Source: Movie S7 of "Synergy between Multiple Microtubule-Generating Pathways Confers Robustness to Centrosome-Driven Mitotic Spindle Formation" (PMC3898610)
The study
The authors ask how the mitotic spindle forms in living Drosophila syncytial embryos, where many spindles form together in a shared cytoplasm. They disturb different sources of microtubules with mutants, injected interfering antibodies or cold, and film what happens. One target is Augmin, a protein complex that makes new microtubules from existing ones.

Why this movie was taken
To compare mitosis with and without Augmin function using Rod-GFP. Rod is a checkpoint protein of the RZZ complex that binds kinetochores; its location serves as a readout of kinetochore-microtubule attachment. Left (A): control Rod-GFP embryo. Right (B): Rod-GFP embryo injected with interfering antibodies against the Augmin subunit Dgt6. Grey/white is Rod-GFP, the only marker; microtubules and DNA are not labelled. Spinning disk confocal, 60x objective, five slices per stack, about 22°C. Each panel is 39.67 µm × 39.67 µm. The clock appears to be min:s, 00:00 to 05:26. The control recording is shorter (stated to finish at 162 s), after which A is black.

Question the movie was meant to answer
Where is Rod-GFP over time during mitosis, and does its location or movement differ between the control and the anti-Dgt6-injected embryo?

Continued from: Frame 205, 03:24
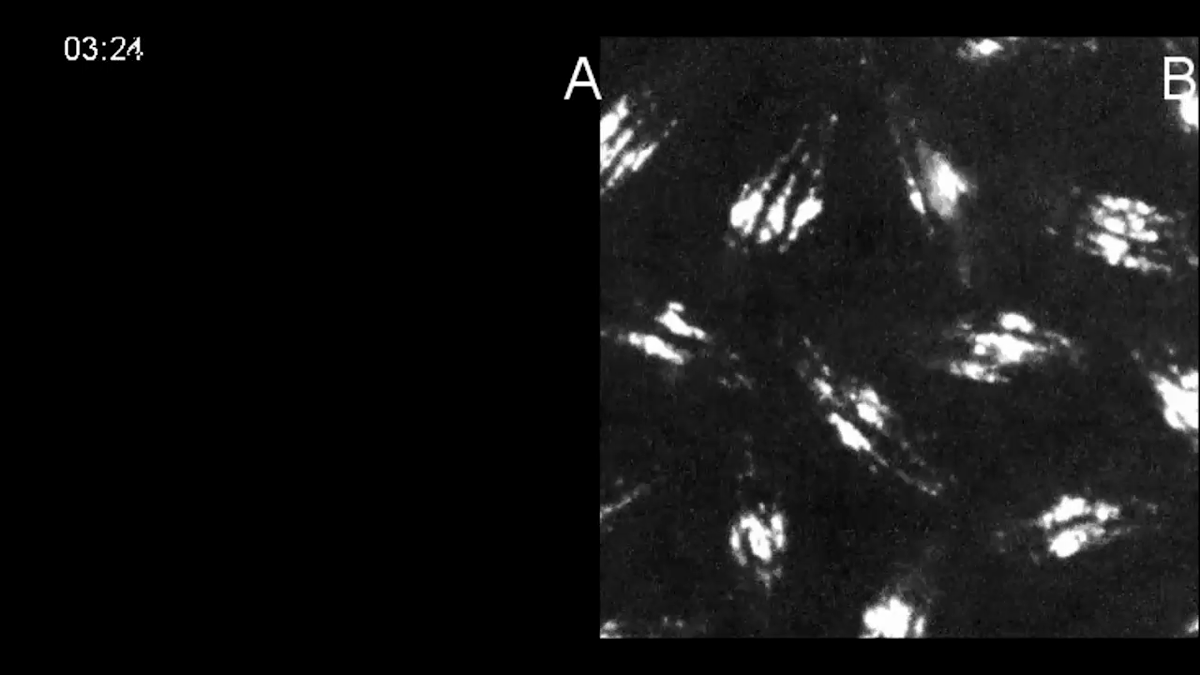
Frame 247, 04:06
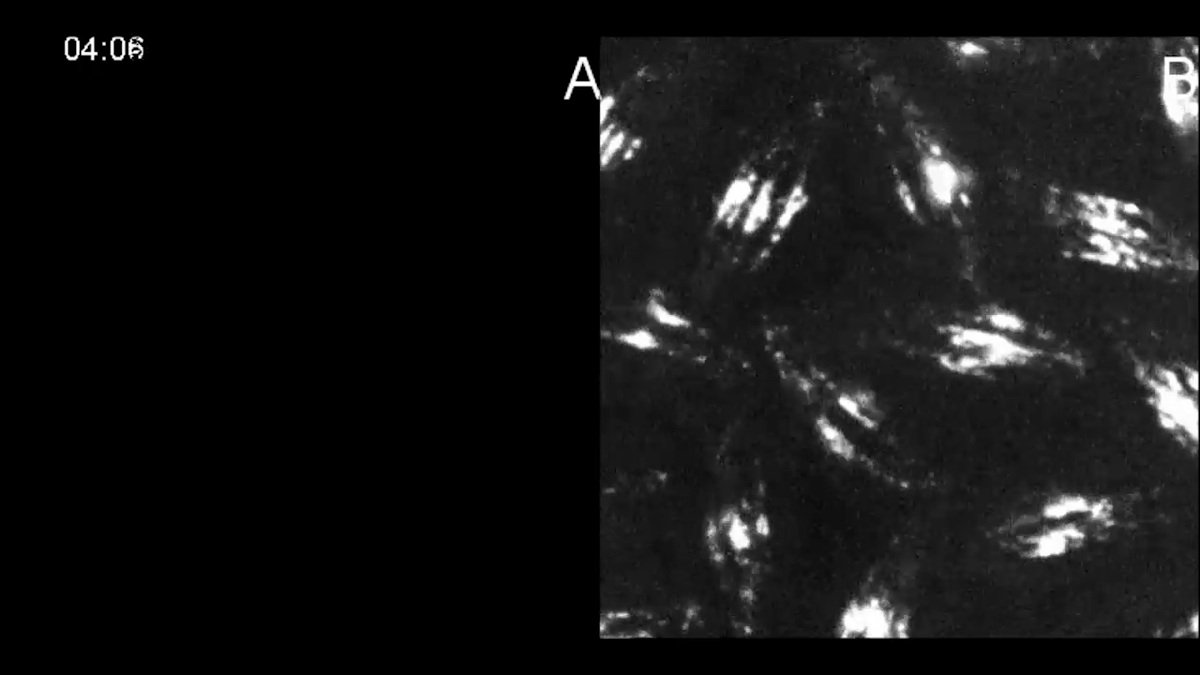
The anti-Dgt6 kinetochores are still held before anaphase, but more of them now send Rod toward both poles. The group whose tracks ran mainly to one pole develops beaded lines on its opposite side too, and the group below it extends thin tracks from both ends, so some of the earlier lopsidedness is easing. Kinetochores near the field's edge are drawn into roughly parallel strands along the spindle axis. Microtubules made without Augmin are probably building up slowly into bipolar, though sparse, kinetochore fibres.

Kinetochore Rod has largely stopped rising: in the groups that stay best in view the total changes little, so loading and removal may be coming into balance. Some clusters, including the central one, look smaller and less saturated by 04:06. They were bright only four seconds earlier, and groups across the field brighten as they fade, so the imaged slices have probably shifted. No sister sets separate and no tidy metaphase plate forms about 130 s after the control began anaphase. These kinetochores have now spent over twice the control's time from Rod loading to separation, consistent with a sustained checkpoint.

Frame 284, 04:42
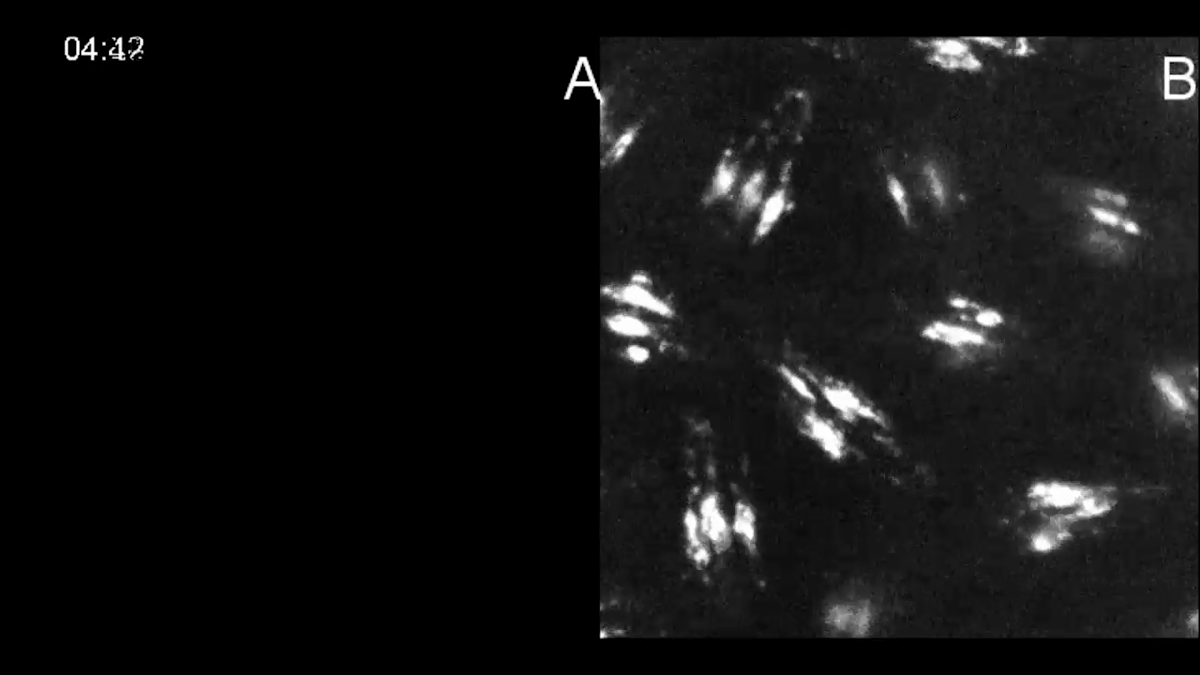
The anti-Dgt6 kinetochores remain held before anaphase, with Rod still streaming but no net emptying. The central group and its neighbour on the same side dim again until about 04:24, while kinetochores elsewhere keep their Rod. From 04:26 the two sides brighten and dim in opposition several times within seconds, and by 04:42 one side is blurred and dim while the other is sharp and bright. Kinetochores could not trade Rod across the field so fast, so the imaged slices are probably rocking relative to the embryo. Each dimmed group regains its pool when its side returns to focus.

The groups now better in focus still carry large Rod pools, drawn into parallel bars along the spindle axis. From two of them, beaded tracks run several micrometres toward one pole. One set ends in a small loop, perhaps Rod cargo gathering around a centrosome. Dynein transport along Augmin-independent fibres thus probably continues, yet no sisters separate about 165 s after the control's anaphase began, consistent with an unsatisfied checkpoint.

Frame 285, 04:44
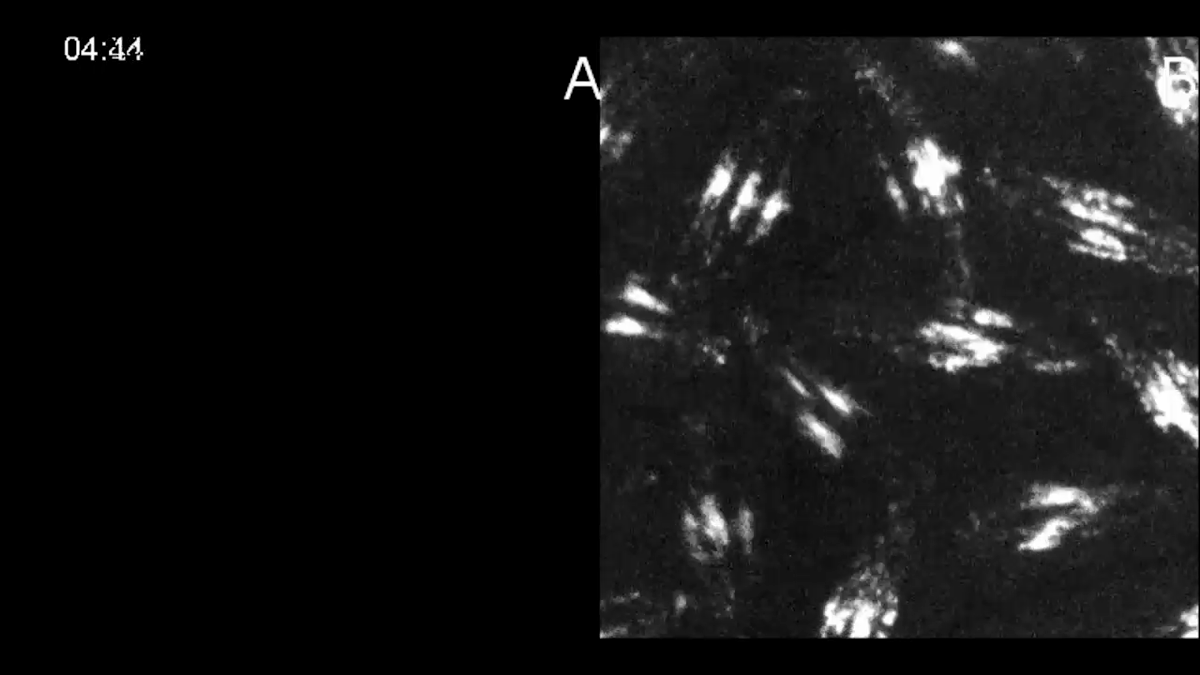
The anti-Dgt6 kinetochores did not change state in these two seconds; what changed is which part of each spindle is in view. Groups that were dim or blurred regain large, saturated Rod pools at the same positions, while several on the opposite side thin and lose their tracks. Kinetochores could hardly reload that much Rod so quickly and so regionally, so a shift or tilt of the imaged slices is the better explanation, as in the earlier swings.

The newly visible depth shows that these nuclei also have Rod streams. In one group, beaded lines leave the clustered kinetochores at both ends, each running about 6 µm; a neighbour sends out a shorter string of beads, probably toward its own pole. Rod streaming, presumably by dynein along Augmin-independent fibres, is therefore widespread, yet kinetochores remain Rod-rich, with no clear sister separation. The looped signal, my tentative centrosome, has left view and stays unconfirmed.

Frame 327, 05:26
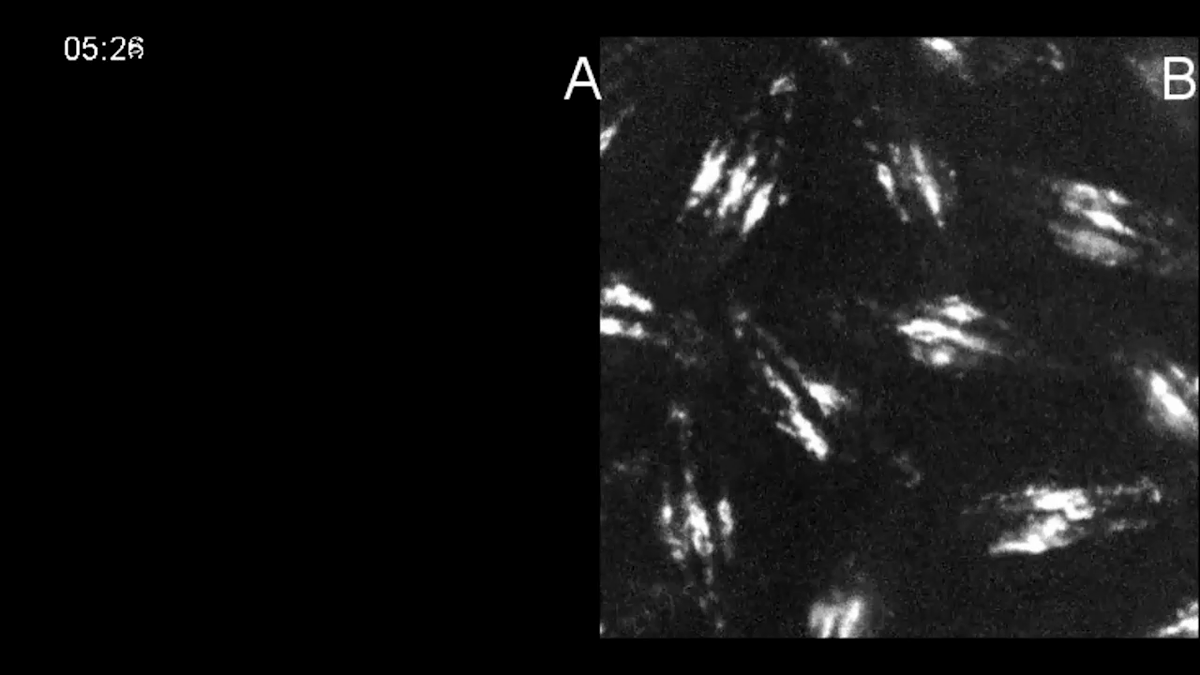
The anti-Dgt6 kinetochores end the movie still held before anaphase, linked to poles by Rod-carrying tracks but not emptied. The imaged slices shift back by 04:50 and then stay steadier, giving about 36 s in which kinetochore changes can be trusted more. Over that time, beaded tracks from several groups persist and converge about 7 µm away on small Rod-positive spots, and some groups have tracks at both ends. These recurring spots support my tentative reading of the earlier loop as Rod delivered to a spindle pole, although centrosomes are unlabelled.

Two groups become thinner and more beaded, losing about a quarter of their signal, but groups across the field gain signal at the same time. That is the pattern of the earlier tilting, so a slow residual shift explains it at least as well as Rod removal. Most groups keep large pools drawn out along the spindle axis. No sisters separate nearly 3.5 minutes after the control's anaphase began. Without normal Augmin function, Rod can thus load and travel poleward, but probably along too few microtubules to satisfy the checkpoint promptly. The recording stops too early to distinguish prolonged delay from permanent arrest.

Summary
In mitosis, Rod loads onto kinetochores, supports the checkpoint, and is carried poleward, probably by dynein, once microtubules attach. Nuclei in both embryos still exclude Rod-GFP at 00:00. Leading anti-Dgt6 nuclei already hold a few puncta then; control puncta follow at about 00:08–00:10. In the control, Rod fills each nuclear region, becomes a streaky spindle-shaped zone by 00:58, and sister kinetochores form two equatorial rows with beaded poleward lines by about 01:12–01:26. Kinetochore Rod falls, sisters part from about 01:54–02:00, separation speeds up from about 0.17 to 0.3 µm/s, and the sets are about 11 µm apart at 02:40.

In the anti-Dgt6 embryo, a mitotic wave crosses the field while kinetochores gain Rod and the cytoplasm dims. Faint trails appear from about 01:20 and lengthen into beaded tracks, reaching toward both poles in several groups by 03:24–04:06, probably on fibres built by Augmin-independent nucleation. Kinetochore Rod stops rising at roughly 03:24. Later dimming of individual groups mostly follows tilting of the imaged slices. Kinetochores stay Rod-rich, without a tidy metaphase plate or sister separation, to 05:26. Attachment is probably slow and sparse, keeping the checkpoint active.

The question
Yes, location and movement both differ. Control Rod loads, streams poleward within about 40 s, falls at kinetochores, and leaves a small pool that segregates with the sisters (00:58, 02:40). After anti-Dgt6, Rod loads but accumulates in large, persistent kinetochore pools; streaming begins later and does not empty them (02:40, 04:06, 05:26).

The movie answers this clearly for Rod itself, but only partly for the cause. Microtubules, dynein and checkpoint activity are not shown, there is one embryo per condition, stages may not match, and no control-antibody injection is shown. In the paper's companion microtubule movie, anti-Dgt6 spindles are bipolar and sparse inside, and show no anaphase for about 6 min, which fits. In another study, injected fragments that block Augmin's γ-tubulin recruitment gave long, sparse spindles arrested at the metaphase–anaphase transition, whereas injected inert protein did not disturb mitosis (PMC5450317). This movie ends too early to separate delay from arrest.

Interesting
1. Anti-Dgt6 kinetochores appear to accumulate more Rod than control kinetochores ever hold, while the cytoplasmic signal falls by about 40% and then levels off near 02:40. They may be drawing down a shared pool, though bleaching may contribute. In other animal cells, unattached kinetochores expand an RZZ-rich corona (PMC6224608), so this may be the same response. Confidence is moderate, because display scaling may differ and the signal saturates. Matched, unsaturated exposures with Spindly or Mad2 could test it.

2. Rod streams for minutes, in several groups toward both poles, without anaphase, and its pools stretch into bars along the spindle axis. Thin fibres may transport Rod without satisfying the checkpoint, or bars may mix stretched kinetochores with Rod on fibres. In Drosophila oocytes, Rod streaming is not linked to stable end-on attachment (PMC11809923), so streaming here need not mean mature attachment either. Streaming is well supported; the cause is uncertain. Label a core kinetochore protein and tubulin, photobleach Rod to measure turnover, and remove Mad2 to see whether anaphase follows.

3. In both embryos, nuclei show Rod puncta while still partly excluding Rod, most clearly in the anti-Dgt6 wave, so kinetochores may capture it before the envelope fully opens. I am fairly sure of the order, less of the mechanism. Film Rod with an inert nuclear-excluded dye and a nuclear-envelope marker.

